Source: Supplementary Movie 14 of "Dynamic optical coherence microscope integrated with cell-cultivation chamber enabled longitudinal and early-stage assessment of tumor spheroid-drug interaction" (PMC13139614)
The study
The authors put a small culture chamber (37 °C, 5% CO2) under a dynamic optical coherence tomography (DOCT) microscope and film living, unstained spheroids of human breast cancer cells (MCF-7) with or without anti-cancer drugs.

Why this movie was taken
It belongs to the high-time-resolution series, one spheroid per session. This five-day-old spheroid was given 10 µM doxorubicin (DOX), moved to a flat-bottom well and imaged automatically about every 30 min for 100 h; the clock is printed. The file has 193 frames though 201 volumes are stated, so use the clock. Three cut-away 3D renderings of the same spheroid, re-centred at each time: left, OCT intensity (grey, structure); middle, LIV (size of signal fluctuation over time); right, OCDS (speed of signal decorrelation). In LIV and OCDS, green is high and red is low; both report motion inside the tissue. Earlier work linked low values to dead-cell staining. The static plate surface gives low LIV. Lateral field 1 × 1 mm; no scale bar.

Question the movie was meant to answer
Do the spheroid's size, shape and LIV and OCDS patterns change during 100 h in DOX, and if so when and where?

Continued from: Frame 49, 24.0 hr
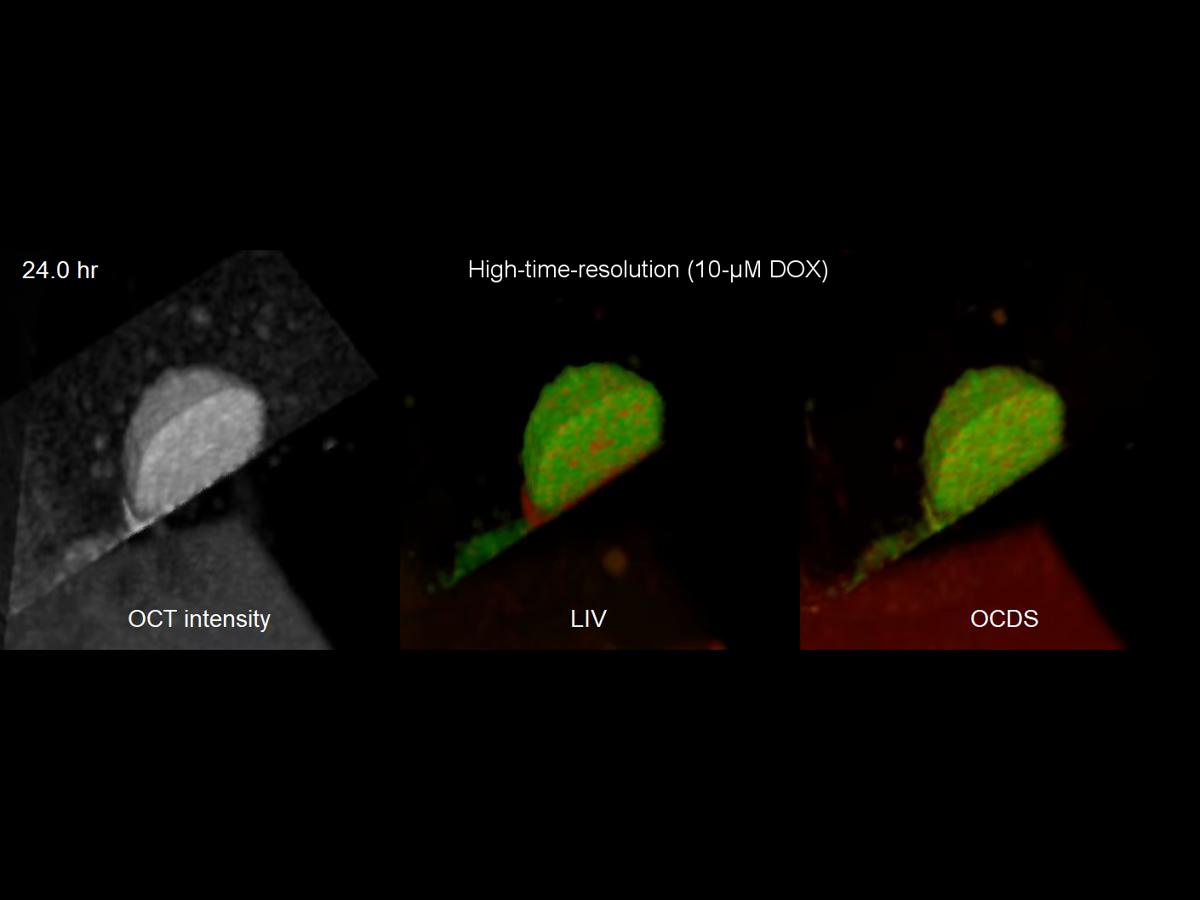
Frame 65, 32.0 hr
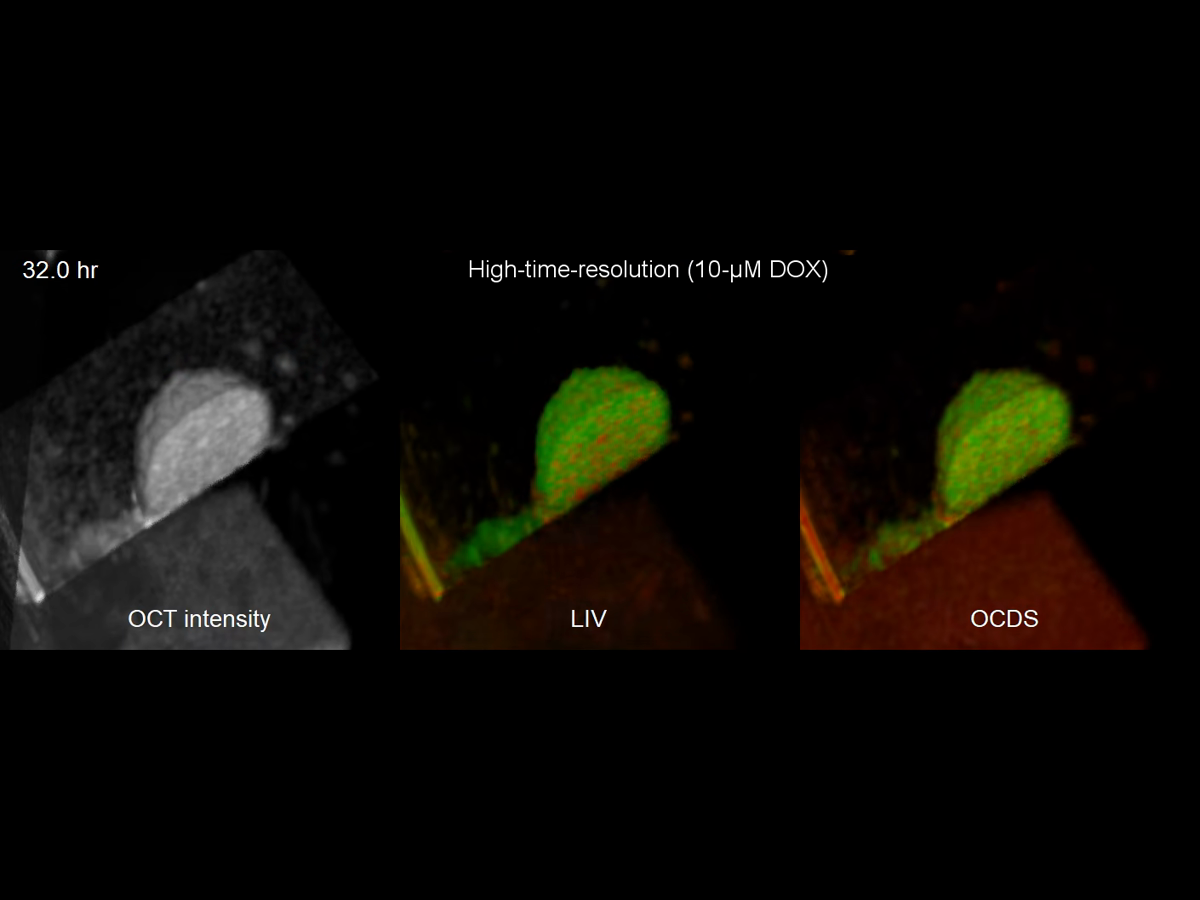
The spheroid's cells still hold together and sustain energy-dependent motion at 32 h in doxorubicin, but the tissue is slowly becoming smaller and less mobile. OCDS stays high throughout. LIV keeps slipping across the cut face, core and margin alike, and by 32 h low-LIV flecks are scattered over its lower half; only the outermost surface holds its LIV. Fluctuations are therefore weakening in many cells without slowing, perhaps because fewer organelles are moving. The cut face is now about a tenth smaller than at 0 h, mainly in height. Arrest with some cell loss, compaction or settling could each do this; the untreated spheroid grew by about half over this time.

At the base, the loose band thickens by about 28 h and persists, now meeting the spheroid as the low-LIV wedge shrinks. Shed cells or fragments have probably accumulated there, covering or displacing the older inactive material; cells creeping out onto the plate are less likely but possible. A straight reflector, probably the well wall, comes into view from 25.5 h. Because volumes are re-centred, the spheroid has probably shifted within the well, which could also sweep debris together.

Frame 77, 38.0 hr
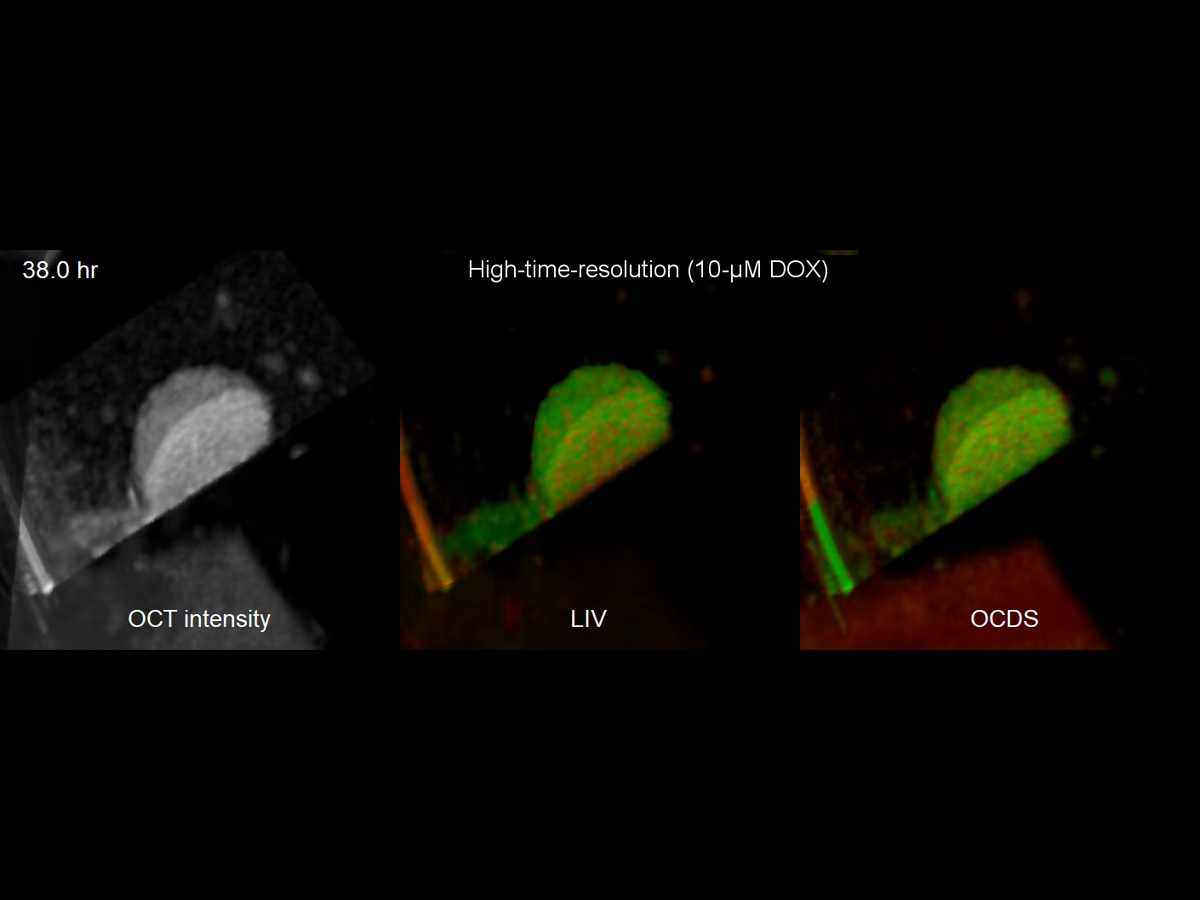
The spheroid's cells lose fluctuation strength through most of the tissue by 38 h, while the tissue stays cohesive. LIV on the cut face has fallen steadily since the first day, about equally at the core and just beneath the surface, and low-LIV flecks now pepper much of it; the lower part is weakest, where signal loss with depth could add. The outermost surface keeps mostly high LIV, and OCDS stays high, so motion is weaker but not yet clearly slower, as if fewer organelles were moving in many cells. The untreated spheroid keeps its upper margin high at this age, so the loss there is probably due to doxorubicin. The scattered pattern fits cells failing one by one under accumulated DNA damage better than a front moving in from the rim.

The spheroid has also shrunk modestly: its cut face is nearly 15% smaller than at 0 h, while the untreated one has grown by about 60%. Halted division with some cell loss or compaction would explain this. The extra smallness at 35 h is brief and probably a shifted cut. The surface looks slightly bumpier. The low-LIV underside and loose basal band persist, the band thinning at 35 h then broadening, probably as debris shifts.

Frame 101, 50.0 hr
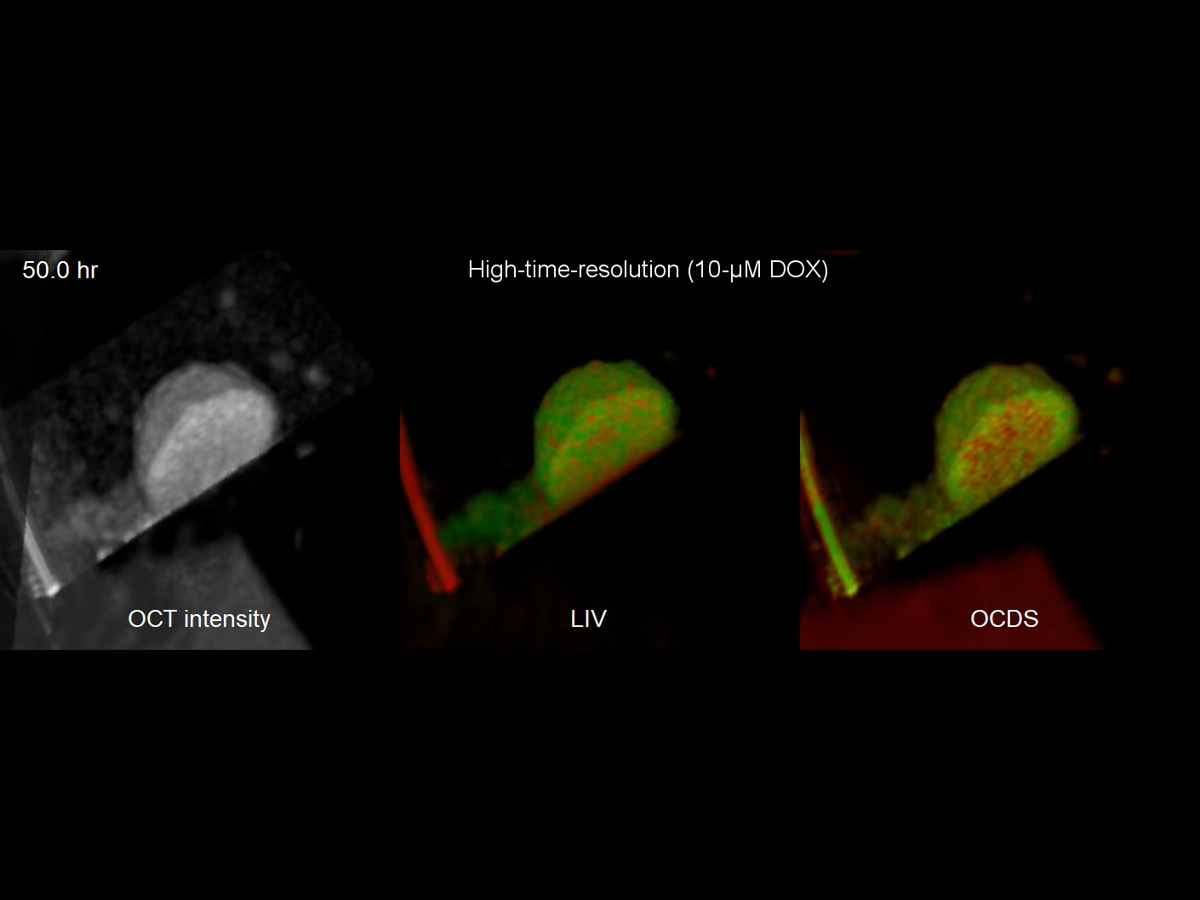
The spheroid's inner cells now show a sustained slowing of internal motion while the tissue stays cohesive. Low-OCDS flecks are sparse at 40 h, gather inside by about 44 h, and form a broad, mottled central zone by 46-50 h. The rim and outer surface stay faster, but they too begin to slow slightly from about 42 h. LIV, already weakened across the cut face, stays nearly level inside while the outer surface starts to lose it. Many inner cells therefore still fluctuate, but more slowly, as if ATP supply or organelle transport were failing before motion stops.

This central zone is not a doxorubicin signature. The untreated spheroid of the same series forms one too, starting by about 30 h and similarly developed by 50 h, probably because its inner cells are poorly supplied with oxygen and nutrients. That spheroid had by then grown by more than three quarters, so supply limits there would be stronger; here the zone appears in a spheroid smaller than at the start, so drug damage may add to poor supply. Death itself is not shown.

The cut face stops shrinking at about 42 h and recovers slightly by 50 h. The tissue does not break up, so its junctions probably still hold. The low-LIV underside and loose basal band persist.

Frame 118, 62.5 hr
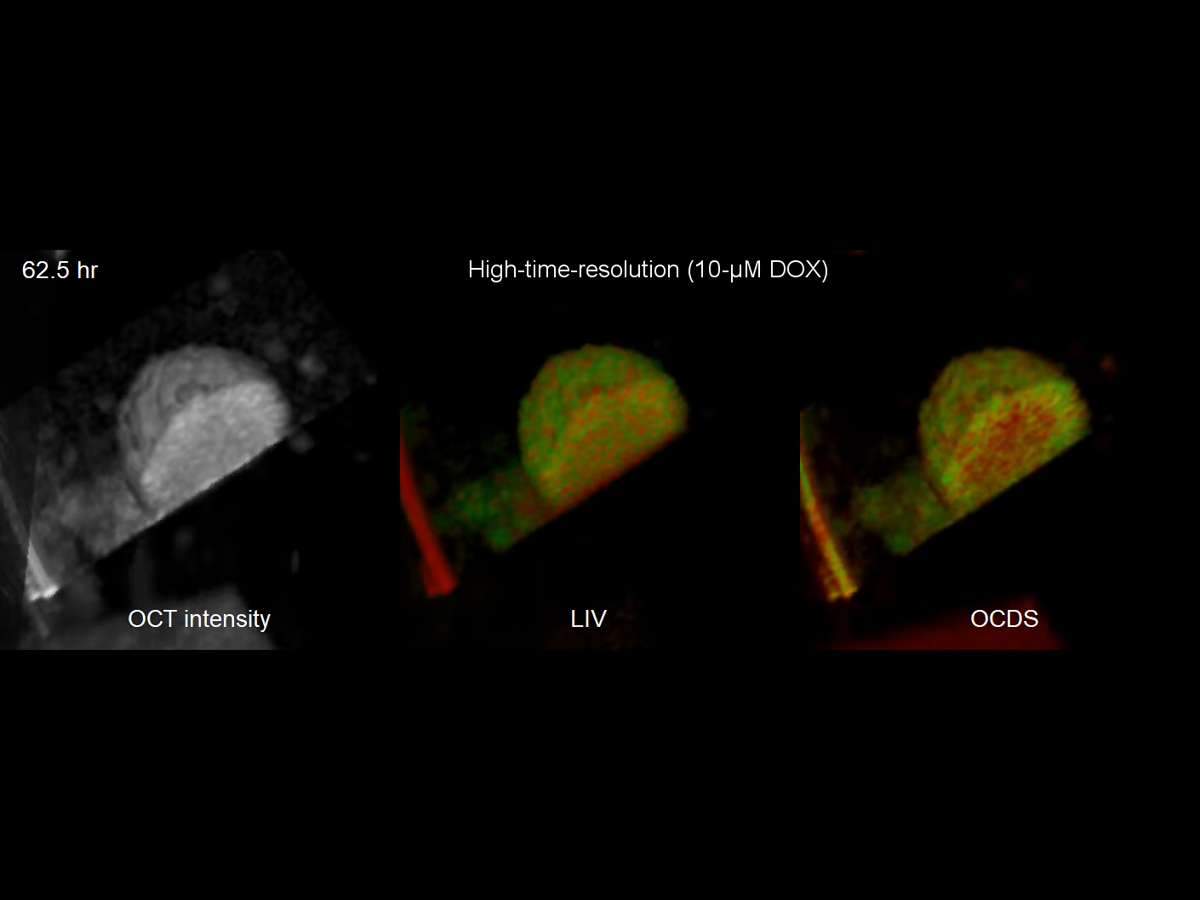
The spheroid's inner cells keep slowing, and the outer cells are slowing gradually too. The central low-OCDS zone consolidates from 50 h, covering more than half of the core by about 53 h and roughly a third of the whole cut face by 62.5 h, while a thinner, faster rim remains. The untreated spheroid's zone covers about half as much of its cut face at this age, so slowing now extends further than supply limits alone gave there. LIV on the outer surface declines steadily through the interval, and low-LIV flecks pepper it and the cut face by 62.5 h. Transport is probably failing in more cells, though this does not establish death.

The spheroid is also enlarging. Its cut face grows by about 15% between 50 and 62.5 h, bringing it back to its starting size, and its surface is already folded by 56-58 h. The record has no images from 58 to 62.5 h, and the cut shows more outer surface at 62.5 h, so the jump there looks larger than it is. Damaged cells taking up water, arrested cells enlarging or loosening junctions could cause the growth; proliferation is unlikely with motion declining.

The loose basal material becomes a shorter, thicker clump separated from the spheroid by a dark cleft, probably shed cells or debris pushed together.

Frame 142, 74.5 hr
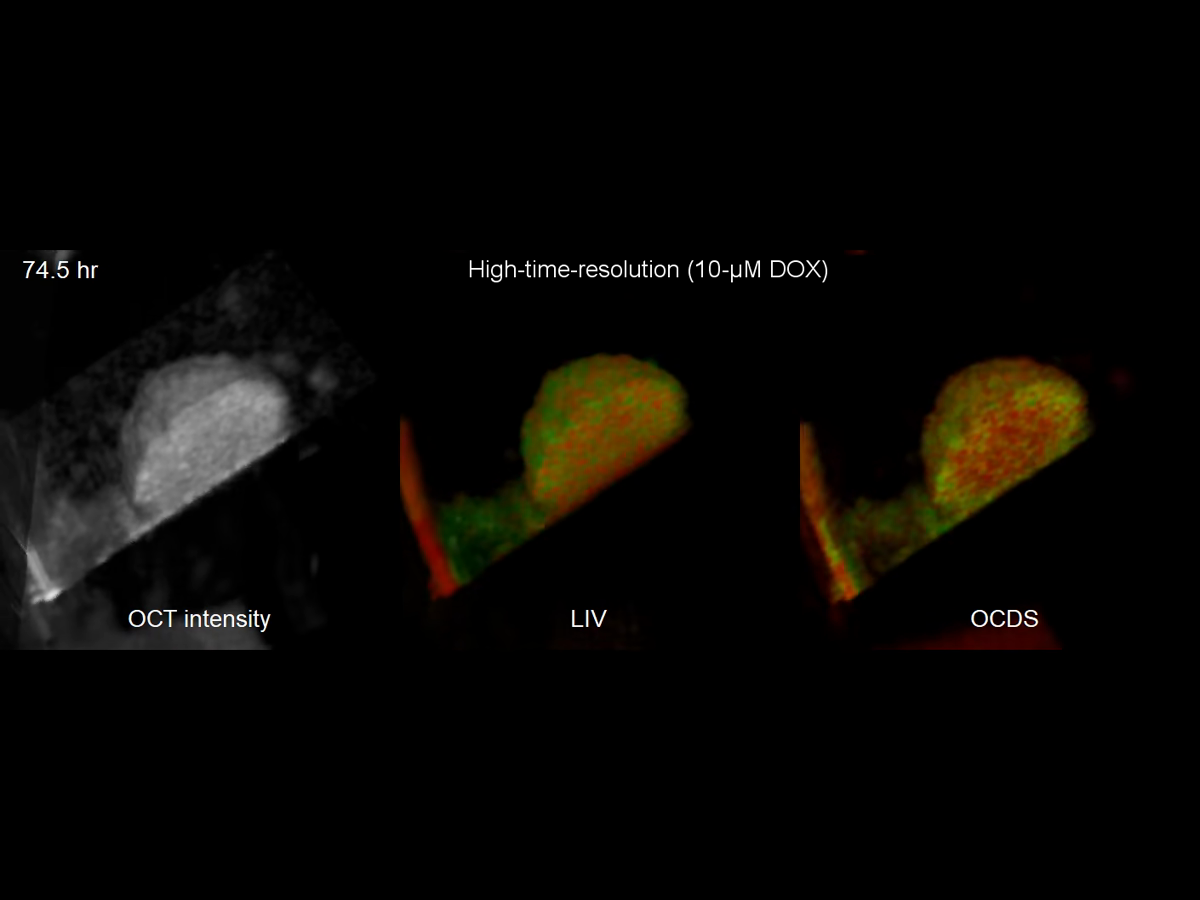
The spheroid's cells lose motion both inside and, more slowly, at the surface. The low-OCDS zone grows from about a third of the cut face at 62.5 h to more than half by 74.5 h, leaving a thinner, uneven margin, and slow patches begin to spread over the outer surface from about 66 h. The patchier look at 70.5 h is a single time point and probably a disturbance. Low-LIV flecks become denser on the cut face, and LIV on the outer surface also keeps falling, so the peppering at 62.5 h was part of a steady loss. Slowing and weaker fluctuation now overlap inside, probably because transport and ATP supply are failing in more cells; death is still not shown. The untreated spheroid keeps a fast outer surface at this age.

The spheroid keeps enlarging: its cut face gains about another 15% and becomes longer. It looks lower and its wrinkles soften only because less of the outer surface is in view, probably from a shifted cut. It has not broken up, so cohesion persists.

The loose basal material spreads into a low layer reaching the well wall, with the cleft less distinct. Its still-high LIV probably reflects passive jiggling of shed cells or debris.

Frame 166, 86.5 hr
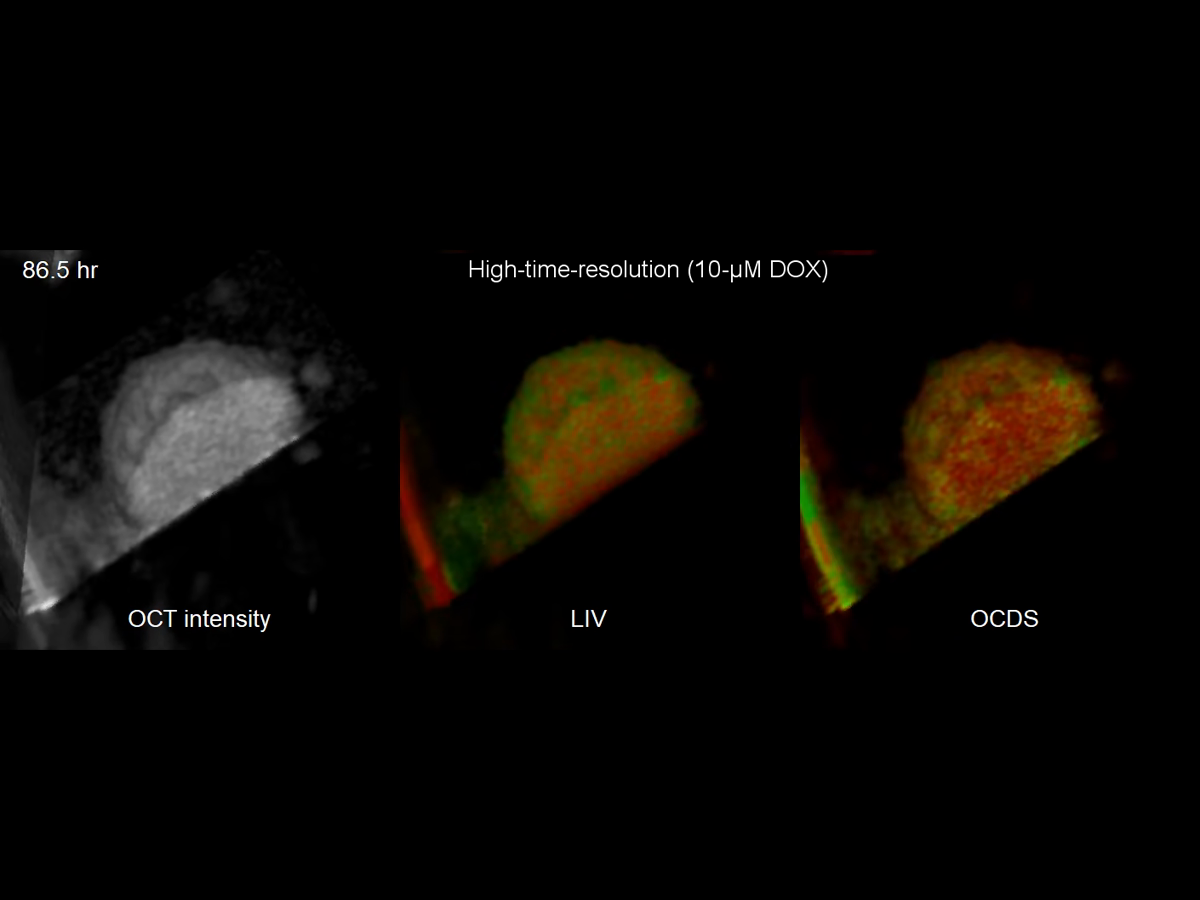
The spheroid's outer cells lose fast internal motion as the tissue swells or loosens. Low-OCDS patches, few on the outer surface at 66 h and common by 74.5 h, cover about half of it by 80-82 h and more by 86.5 h, leaving scattered faster patches. The slow interior widens until over three quarters of the cut face is slow, with only patchy flicker. In the untreated spheroid the slow zone stays central, on about a quarter of the cut face, and the surface stays fast, so failure of the outer cells is probably due to doxorubicin rather than long culture. LIV on the surface falls only slightly further and stays mixed; death is not shown.

The spheroid continues to enlarge, its cut face gaining nearly a fifth and its surface folded and bumpy. The enlargement under way since about 50 h is therefore lasting. Damaged cells taking up water, arrested cells enlarging or weakening junctions could each explain it; proliferation is unlikely as motion falls. In earlier work MCF-7 spheroids also swelled in 10 µM doxorubicin, attributed there to membrane damage and loosened bonds between cells (PMC10858208). The cells still form one mass.

The basal layer looks shorter and fainter, perhaps as debris disperses or the spheroid's widening flank crowds it.

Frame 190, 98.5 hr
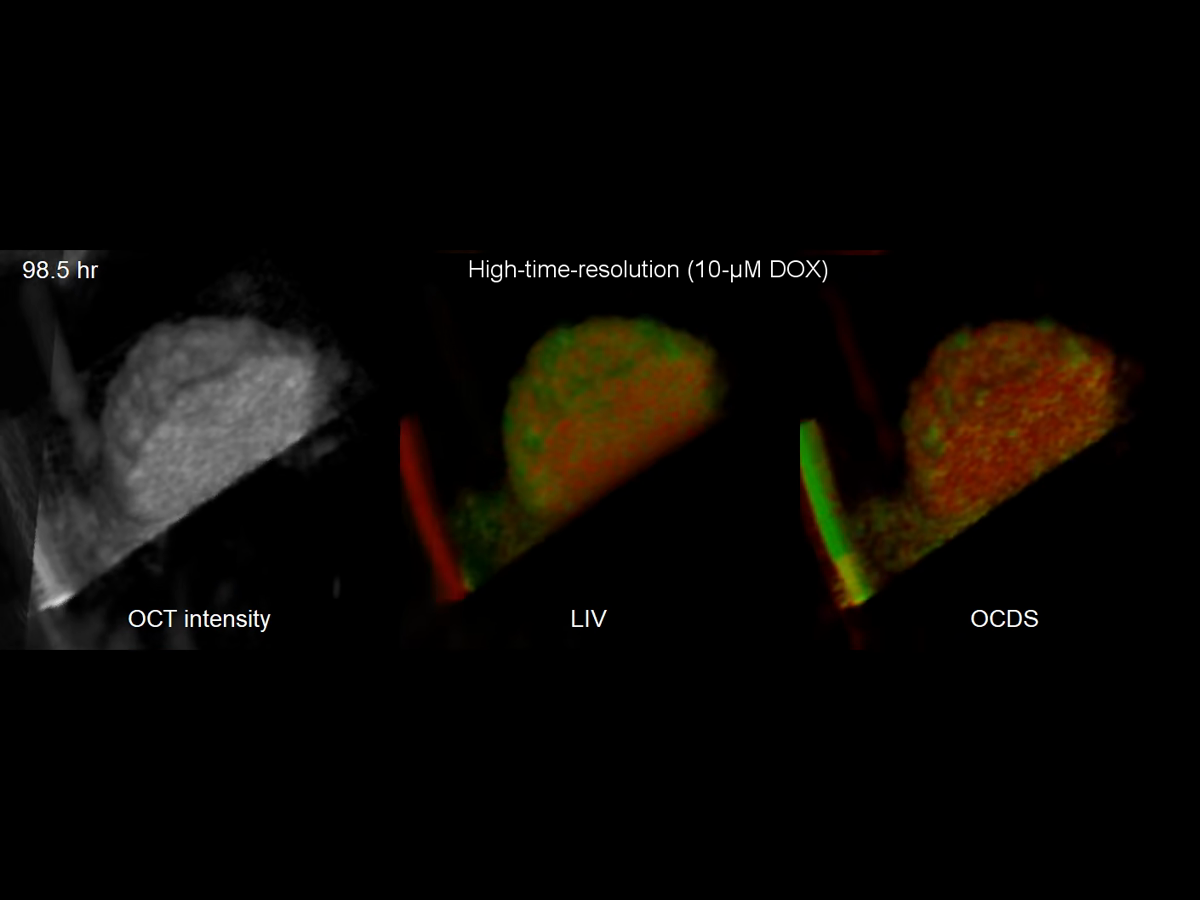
The spheroid's cells are now slow almost everywhere, so the loss of fast motion, densest inside at first, has spread through most of the tissue. Low OCDS fills nearly the whole cut face and most of the outer surface by 98.5 h, despite a brief lightening at 96.5 h. Only scattered faster patches remain near the surface. The untreated spheroid at this age is slow only over a central quarter or so. LIV falls less completely: the cut face is more evenly low to intermediate, especially toward the base, while LIV on the outer surface stops falling and stays higher. Those cells probably retain some transport, though passive motion in loosened or dying cells could contribute; death is not shown.

The spheroid enlarges steadily and faster than before, its cut face gaining about a quarter in these 12 h, with a bumpy surface and a fuzzier flank. The cut face also scatters less light as it grows, a dimming hardly seen in the untreated spheroid. Diluted or loosened tissue would explain both, so water uptake, enlarged arrested cells or weakened junctions remain likelier than proliferation. The mass neither shrinks nor breaks apart. The loose basal layer persists, so the debris had not simply dispersed.

